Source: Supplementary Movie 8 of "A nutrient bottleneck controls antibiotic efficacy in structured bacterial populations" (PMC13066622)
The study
The authors immobilise stationary-phase E. coli in transparent granular hydrogel, let nutrient and antibiotic diffuse in from one side, and image the population by confocal microscopy to study how spatial structure affects antibiotic treatment.

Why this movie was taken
It tests a much lower antibiotic dose than most of the other experiments. A cell-free reservoir (dark, left) initially holds 16 µg/mL fosfomycin and 2.2 mM glucose; the cell section (right) starts with 10^8 CFU/mL and neither chemical. A divider between them is removed at time 0. Green is GFP made constitutively by the cells (live cells with intact membranes); magenta is propidium iodide, a dead-cell indicator. Three biological replicates are stacked as rows. Frames are probably maximum projections of slices 100 µm apart over 3.5 mm depth, as in the matching figure. Dim vertical stripes are stitching artefacts. The printed clock runs from 00:40 to 24:00 h, about 40 min per frame, at 37 °C. Scale bar 1 mm.

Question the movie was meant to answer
How do the live-cell and dead-cell signals change over space and time at this low fosfomycin dose, and do the replicates agree?

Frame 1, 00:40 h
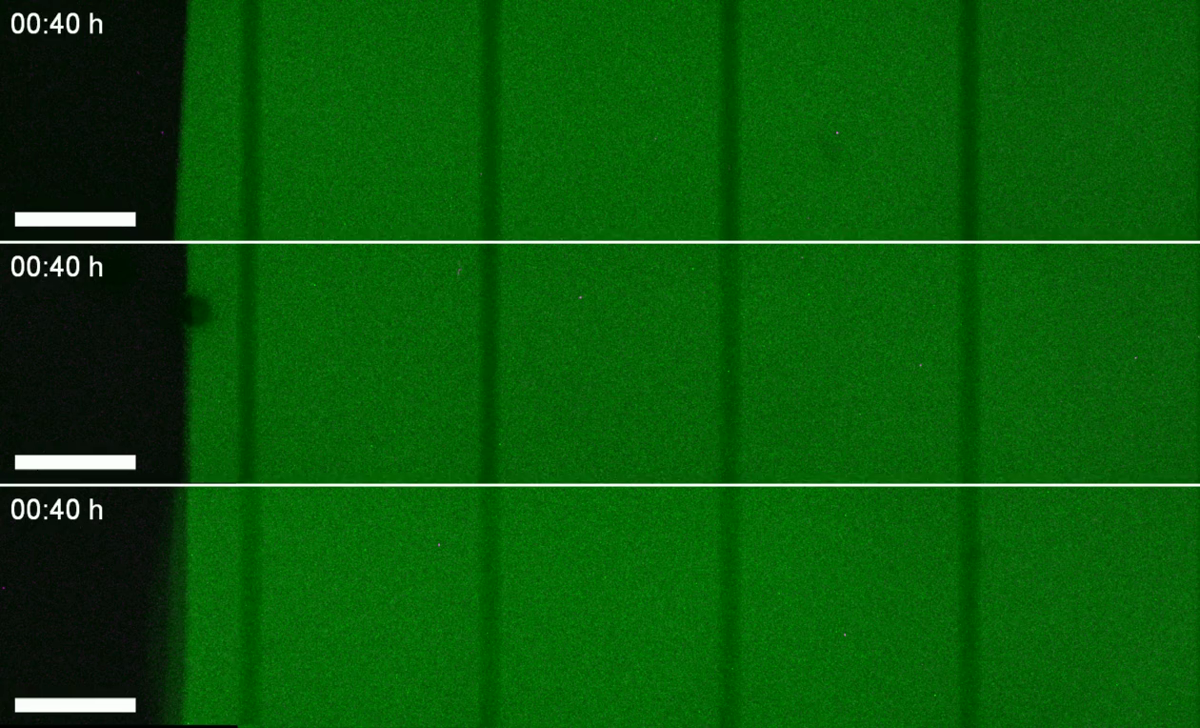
The system is a dense, starved E. coli population held in place between hydrogel grains, so that small molecules can move by diffusion while the cells largely stay put. Stationary-phase cells build little new wall. When glucose arrives they can resume growth, which requires peptidoglycan synthesis, and fosfomycin blocks that by inactivating MurA, the first committed enzyme of the pathway. Growing cells deprived of new wall typically lyse, whereas dormant ones tend to survive. Glucose and drug enter from the same side, and cells near the boundary can consume glucose before it reaches deeper neighbours, so position should set both growth and vulnerability. At this low dose, which diffusion will dilute further, the open question is whether waking cells die or outgrow the drug.

At 40 min the population is intact and has not visibly responded. GFP fills the cell section almost evenly in all three replicates, with no band of growth or loss at the boundary, and only scattered specks carry propidium iodide. Both solutes have probably already entered the nearest millimetre or so, so the cells there may be in lag. GFP is stable and was mostly made earlier, so its brightness reports retained, intact cells rather than current activity. The third replicate has a softer boundary, probably from slight mixing or a tilted edge when the divider was removed.

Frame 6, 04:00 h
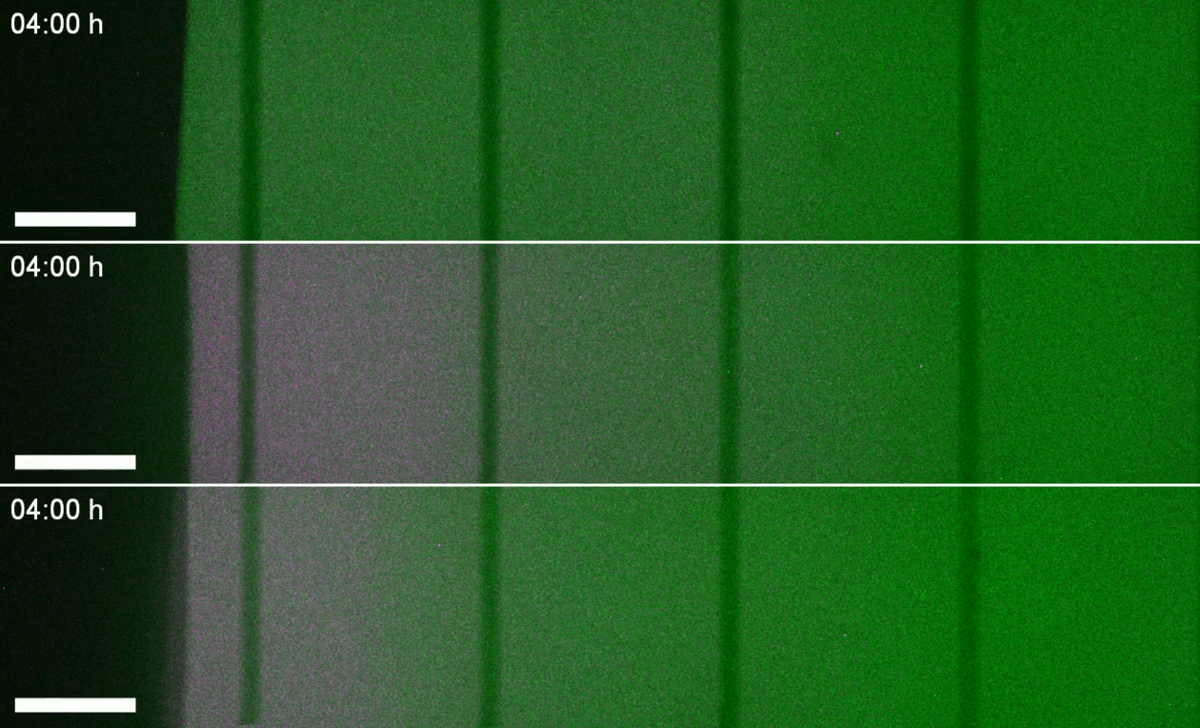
Cells near the reservoir are now letting in propidium iodide, probably because glucose restarted growth while fosfomycin blocked new wall synthesis. Propidium iodide first rises within about 1 to 2.5 mm of the boundary at 02:00 h, after a lag, and its weak leading part reaches roughly 5 to 6 mm by 04:00 h, a distance small solutes could diffuse in that time. In this weak first phase GFP stays within a few per cent of its starting level, so the cells have not yet burst. Glucose is the likely trigger: in the study's glucose-free movie, 128 times more fosfomycin leaves both signals nearly unchanged for 24 h. Deeper cells keep GFP and little propidium iodide, as expected if they are dormant or have received too little glucose and drug.

A stronger second phase has begun at the boundary in replicates 2 and 3 by 03:20 h, faster in replicate 2, and by 04:00 h GFP there has dropped by nearly a tenth as propidium iodide climbs. A faint GFP haze in the reservoir may be protein released by lysis. Replicate 1 shows only the weak, broad rise and keeps nearly all its GFP: either a minority is dying, or energised live cells are taking up some dye, as suggested for bacteria with high membrane potential (PMC6482146). The replicates agree on direction but not yet on severity.

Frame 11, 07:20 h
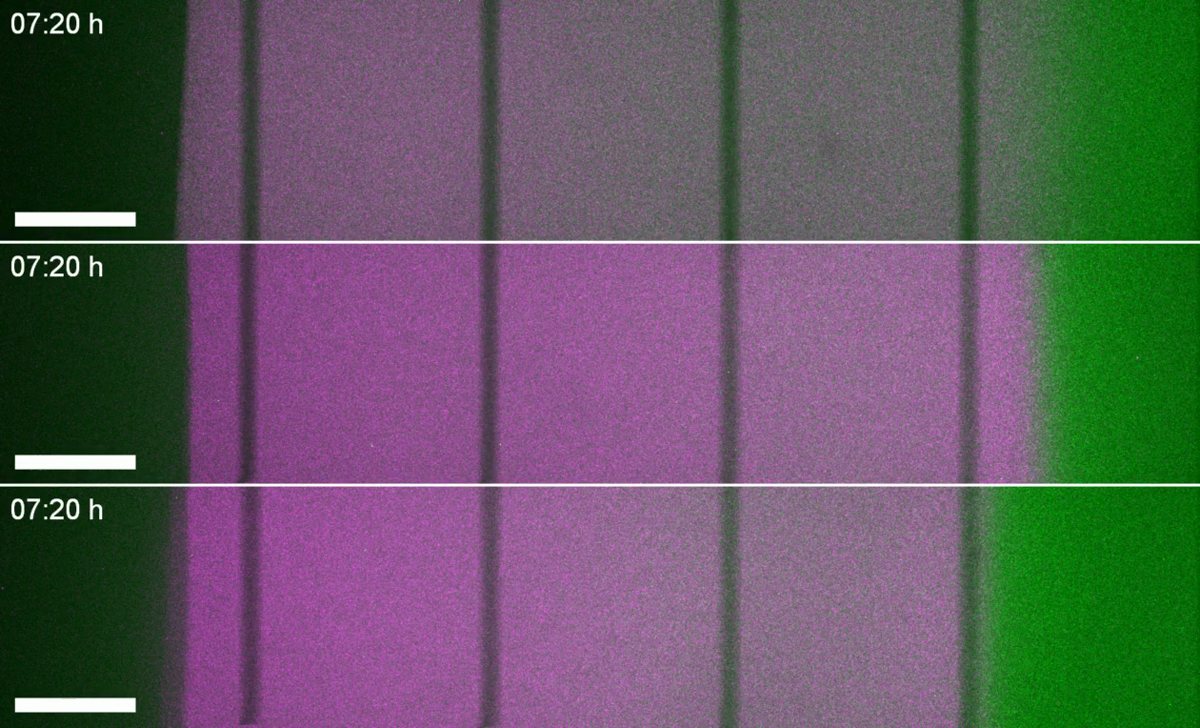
The killing zone has deepened but now slows at a sharp edge, while the cells just beyond that edge brighten in GFP before they die. The edge reaches roughly 6.2 to 6.8 mm by 05:20 h, then advances only about 0.5 mm in two hours. Diffusion alone would blur such an edge, so glucose uptake at the front is a likely cause; in the study's movies, ten times more cells or ten times less glucose gives a much shallower edge, although drug dose also differs in some comparisons. Within about 1 mm beyond the edge, GFP rises by roughly a quarter in replicates 2 and 3 and about a seventh in replicate 1, with little propidium iodide. These cells have probably woken and are making new protein, the growth that makes fosfomycin lethal. With another class of wall inhibitor, beta-lactams, biomass also rises transiently before lysis (PMC10333910). Only cells deeper still are plausibly dormant.

Behind the edge, the strong propidium iodide phase sweeps inward, nearly filling the zone in replicate 2, while in replicate 3 its strongest part still lies nearer the reservoir. Replicate 1 follows weakly and later. GFP falls by up to a third near the boundary but is scarcely below its starting level beyond about 4 mm. With a GFP haze filling the reservoir, this suggests that lysed cells release GFP which escapes there but lingers in the gel deeper down, so propidium iodide marks death better. The replicates agree on depth to about 0.6 mm but differ in timing and extent of death.

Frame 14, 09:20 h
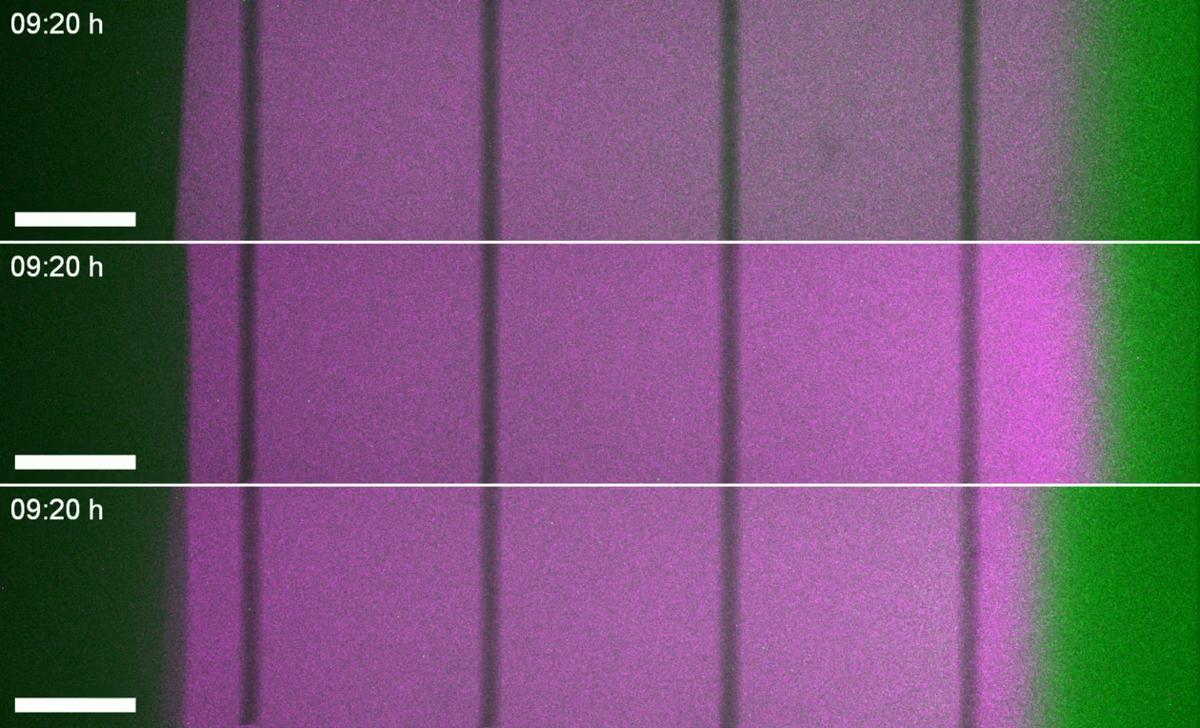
The unkilled region is still shrinking: the killing edge has not stalled but creeps about 0.3 to 0.5 mm deeper in two hours in every replicate, reaching roughly 7.2 to 7.7 mm. One likely reason is that dying cells stop consuming glucose, so more passes to deeper cells, which wake with fosfomycin present. The GFP-bright band moves ahead of the edge and strengthens to about 25 to 35% above the early level in all three replicates, as expected if each layer grows briefly before it dies. These cells still largely exclude propidium iodide.

Death behind the edge is becoming more complete. In replicate 2, a band about 1 mm wide just behind the edge becomes the most strongly propidium iodide-stained region, while staining nearest the reservoir weakens by a few per cent. Cells that grew more before dying may hold more DNA; older corpses losing DNA, or uneven dye supply, could also contribute. Replicate 3 shows the same pattern later and more weakly. In replicate 1, propidium iodide spreads inward gradually without such a band. GFP differs little between replicates in the older dead zone, so the difference in severity shows mainly in propidium iodide. A handful of tiny GFP-bright specks are just becoming detectable among the dead cells in replicates 2 and 3; whether they are survivors is not yet clear.

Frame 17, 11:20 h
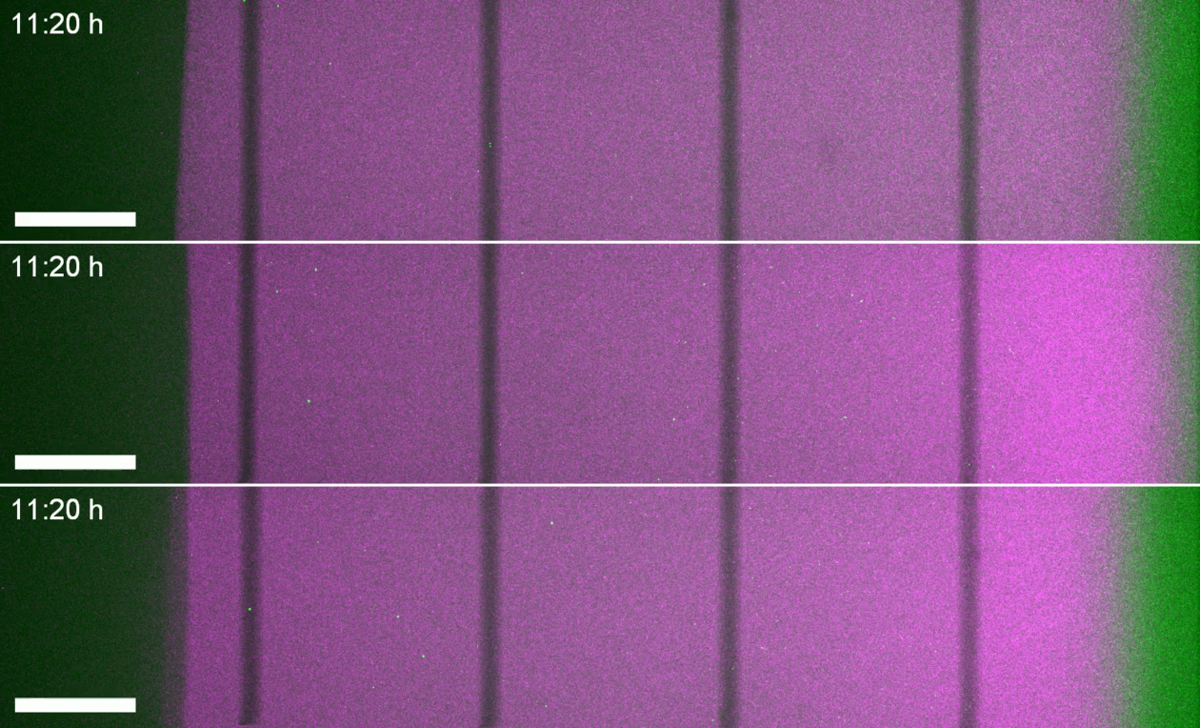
The killing front is still moving and in replicates 2 and 3 has sped up, to about 0.7 mm in two hours, reaching roughly 7.9 to 8.3 mm; replicate 1 advances nearer 0.4 mm. This fits dying cells leaving glucose for deeper neighbours. The GFP-bright band still precedes the front, peaking at about 35% above the early level in replicates 1 and 3, so these deep cells probably make new protein before they are permeabilised. In replicate 2 only a dimming strip of this band remains in view, though more may lie deeper.

The strongly propidium iodide-stained band widens inward, while its rear stays near where the front first slowed. It covers much of the ground the GFP-bright cells occupied before dying, so growth before death may matter more than corpse ageing, although a stitching seam sharpens that rear edge. Replicate 1 catches up in propidium iodide behind its front, while its deeper dead cells lose only a few per cent of their GFP.

Within the dead zone, tiny GFP-bright spots, detectable from about 09:00 to 10:00 h, stay in place and brighten; about 5 are visible in replicate 1, 10 in replicate 3 and 20 in replicate 2. They may be microcolonies from survivors, either tolerant cells, cells of a less susceptible subpopulation or fosfomycin-resistant mutants, for example in drug-uptake genes; continued growth would support this.

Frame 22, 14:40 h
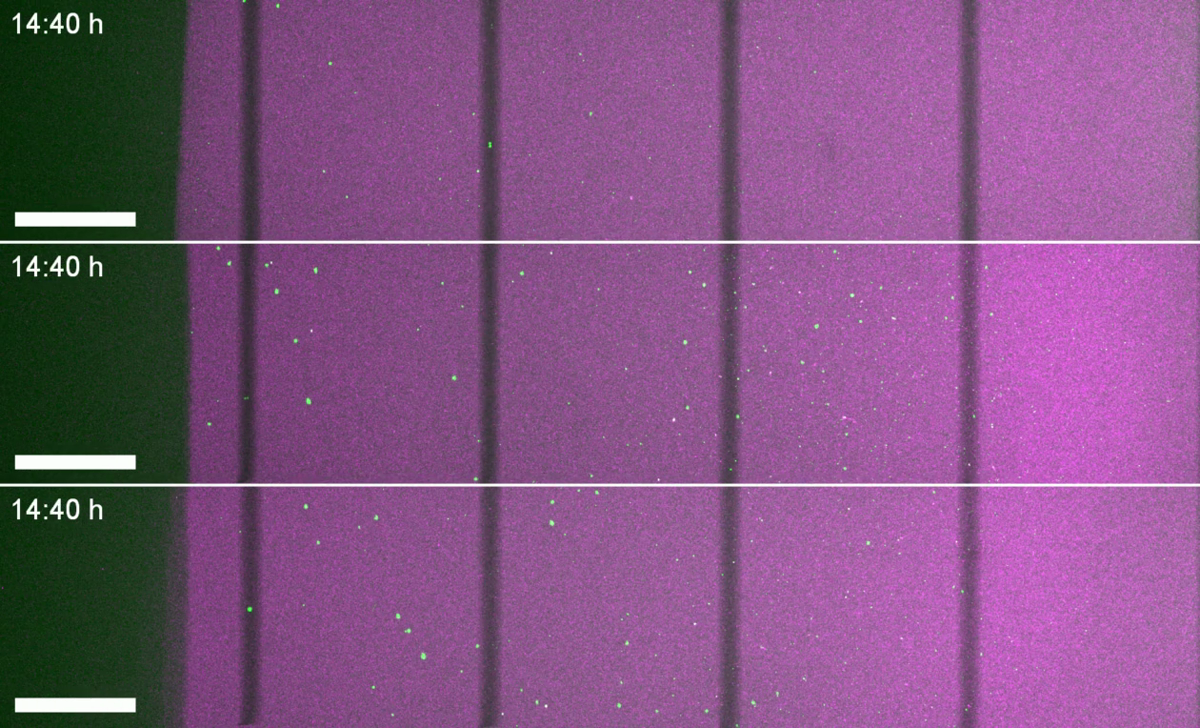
Rare survivors are now growing within the killed population, while the killing front sweeps out of view. GFP-bright spots keep their positions but enlarge and brighten, and their number rises to about 40 in replicate 1, 80 in replicate 3 and 140 in replicate 2. This supports the microcolony idea: cells dividing in place between hydrogel grains and making new GFP. With about 6 million starting cells in view (assuming the full 3.5 mm depth), that is a frequency near 10⁻⁵, probably an underestimate because slices 100 µm apart can miss small colonies. Pre-existing fosfomycin-resistant mutants, such as those with impaired GlpT or UhpT uptake, are plausible. Heteroresistant subpopulations at about 10⁻⁵ are also known in E. coli strains with reduced metabolic activity (PMC12993851), and tolerant cells escaping a diluted drug remain possible. Leftover glucose and lysed neighbours could feed them. The largest colonies tend to lie nearer the reservoir, where nutrient arrived first; replicate 2 has many smaller, deeper ones.

The last GFP-bright cells that exclude propidium iodide leave the deep end of the view in replicate 2 by about 12:40 h, in replicate 3 by 13:20–14:00 h, and almost entirely in replicate 1 by 14:40 h. Diffuse GFP there falls back only toward its starting level, probably because released or trapped GFP remains among permeabilised cells. The strong propidium iodide band now fades in replicates 2 and 3, restoring corpse ageing, perhaps DNA loss, as a contributor.

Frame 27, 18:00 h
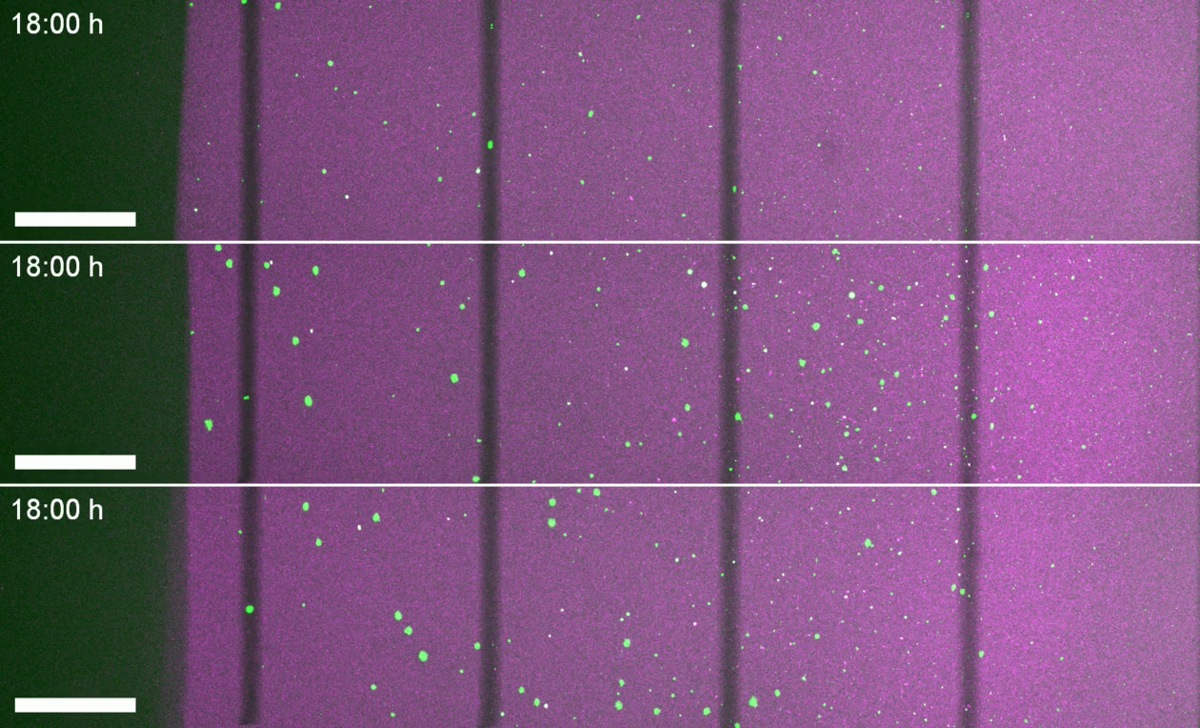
The survivors are regrowing as separate microcolonies while the surrounding population stays permeabilised. Colonies keep their positions, and the largest widen from roughly 40–50 to 70–80 µm. If roughly spherical, that is several-fold more volume, or about two to three divisions. Growth continues hours after their neighbours died, which favours heritable resistance or a subpopulation able to grow in the drug over brief tolerance, although drug at a tolerable level could also allow it.

Small colonies keep appearing, including in the deepest zone and in replicate 1, which now has about 120, against about 170 in replicate 3 and 240 in replicate 2. Deeper cells probably woke later, so their colonies lag. In replicates 2 and 3, colonies are densest about 5–7 mm from the boundary, several times denser than in the nearest 2 mm; replicate 1 shows a weaker trend. Lower drug exposure, or the brief growth before death, might let more lineages survive there.

Some colonies turn from GFP-bright to bright in both GFP and propidium iodide, while similar-sized neighbours stay GFP-only. They may contain dying as well as dividing cells, perhaps reflecting partial resistance, but DNA released outside living cells also binds the dye in E. coli biofilms (PMC6482146). Meanwhile, the strong propidium iodide band keeps fading in replicates 2 and 3, consistent with degrading DNA in corpses, though dye loss is possible.

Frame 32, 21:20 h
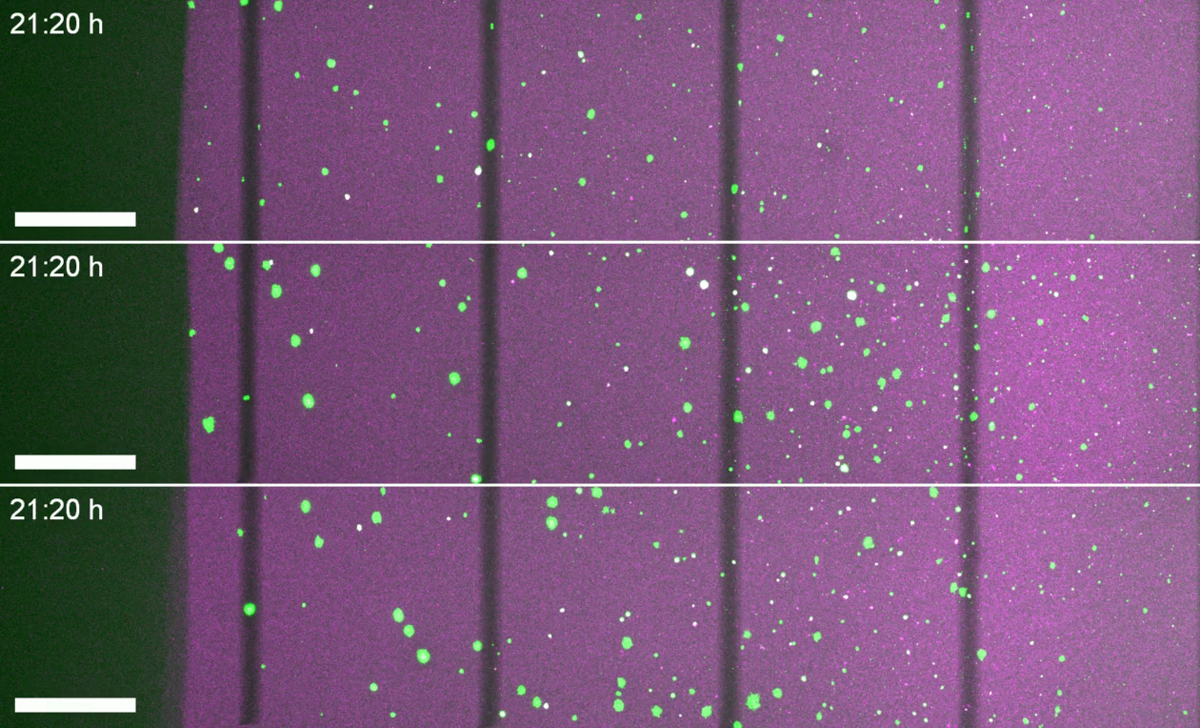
The surviving lineages keep expanding as compact microcolonies in all three replicates, and no diffuse GFP returns between them, so most of the original population has not recovered. The largest colonies widen from about 70–80 to 100–120 µm, roughly one and a half to two doublings in volume if spherical. Their width increases at a fairly steady rate, about 10 µm per hour or slightly more, as expected if mainly the outer cells grow while nutrient or oxygen runs short inside, though glow around bright colonies could exaggerate size.

Deeper than about 7 mm, many specks have become distinct GFP colonies in all three replicates, supporting later waking there. Elsewhere in replicates 2 and 3 few new colonies appear, so most survivors there may already have declared themselves; replicate 1 is still adding smaller ones and has caught up in number, near 200. Growth this late and at every depth strengthens the case for lineages able to grow in the drug, although the movie cannot exclude drug dilution.

Mixed GFP and propidium iodide colonies diverge: several in replicate 2 enlarge, so division outpaces death, while some small ones barely change and may have arrested. On the whole they widen more slowly than GFP-only colonies of similar starting size. The surrounding corpses keep losing propidium iodide signal, most clearly in replicate 2.

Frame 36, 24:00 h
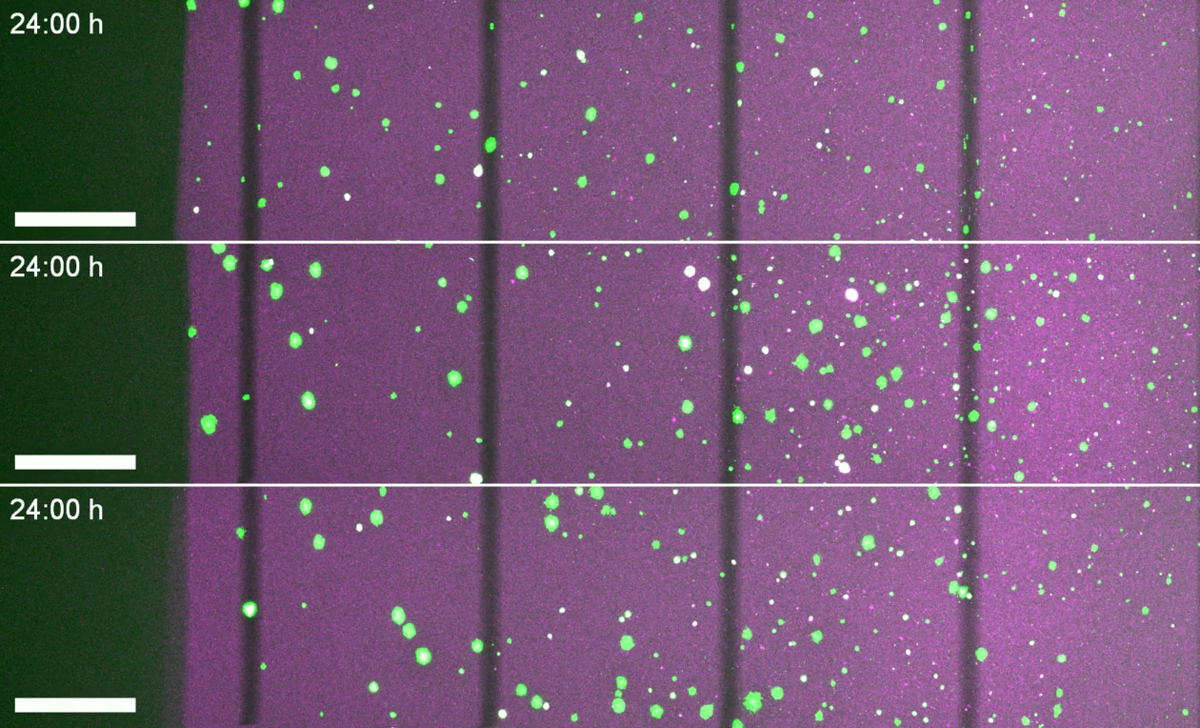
The surviving lineages are still expanding at nearly the same pace: the largest colonies widen by about 20 to 35 µm, close to 10 µm per hour, reaching roughly 120 to 155 µm. Steady widening means each colony's volume takes longer to double as it grows. Some large colonies now gain propidium iodide signal at their centres. In replicate 2, a colony about 4 mm from the boundary develops a propidium iodide-bright core inside a GFP-bright rim, as does one near the boundary in replicate 3; another in replicate 2 becomes bright in both signals almost throughout. Crowded inner cells may run short of nutrient or oxygen and die, so late mixed signal need not mean partial resistance; residual fosfomycin, DNA released in the core, or GFP light leaking into the dye channel where the colony is thickest could contribute. Several colonies look lobed, perhaps from pushing into gaps between hydrogel grains.

Deep colonies also enlarge, most clearly in replicate 2, while diffuse GFP does not return. Colony number has almost stopped rising, at about 200 in replicates 1 and 3 and 270 in replicate 2, or at least 3 to 5 × 10⁻⁵ of the starting cells, and in all three it is higher deep in the gel than near the boundary. By 24 h, all replicates share the sequence of inward-moving death followed by local regrowth, differing in timing and colony abundance. Even this low dose permeabilises most cells in view but leaves growing survivors. Resistant or heteroresistant lineages are likely; confirming that would require recovering and testing them.

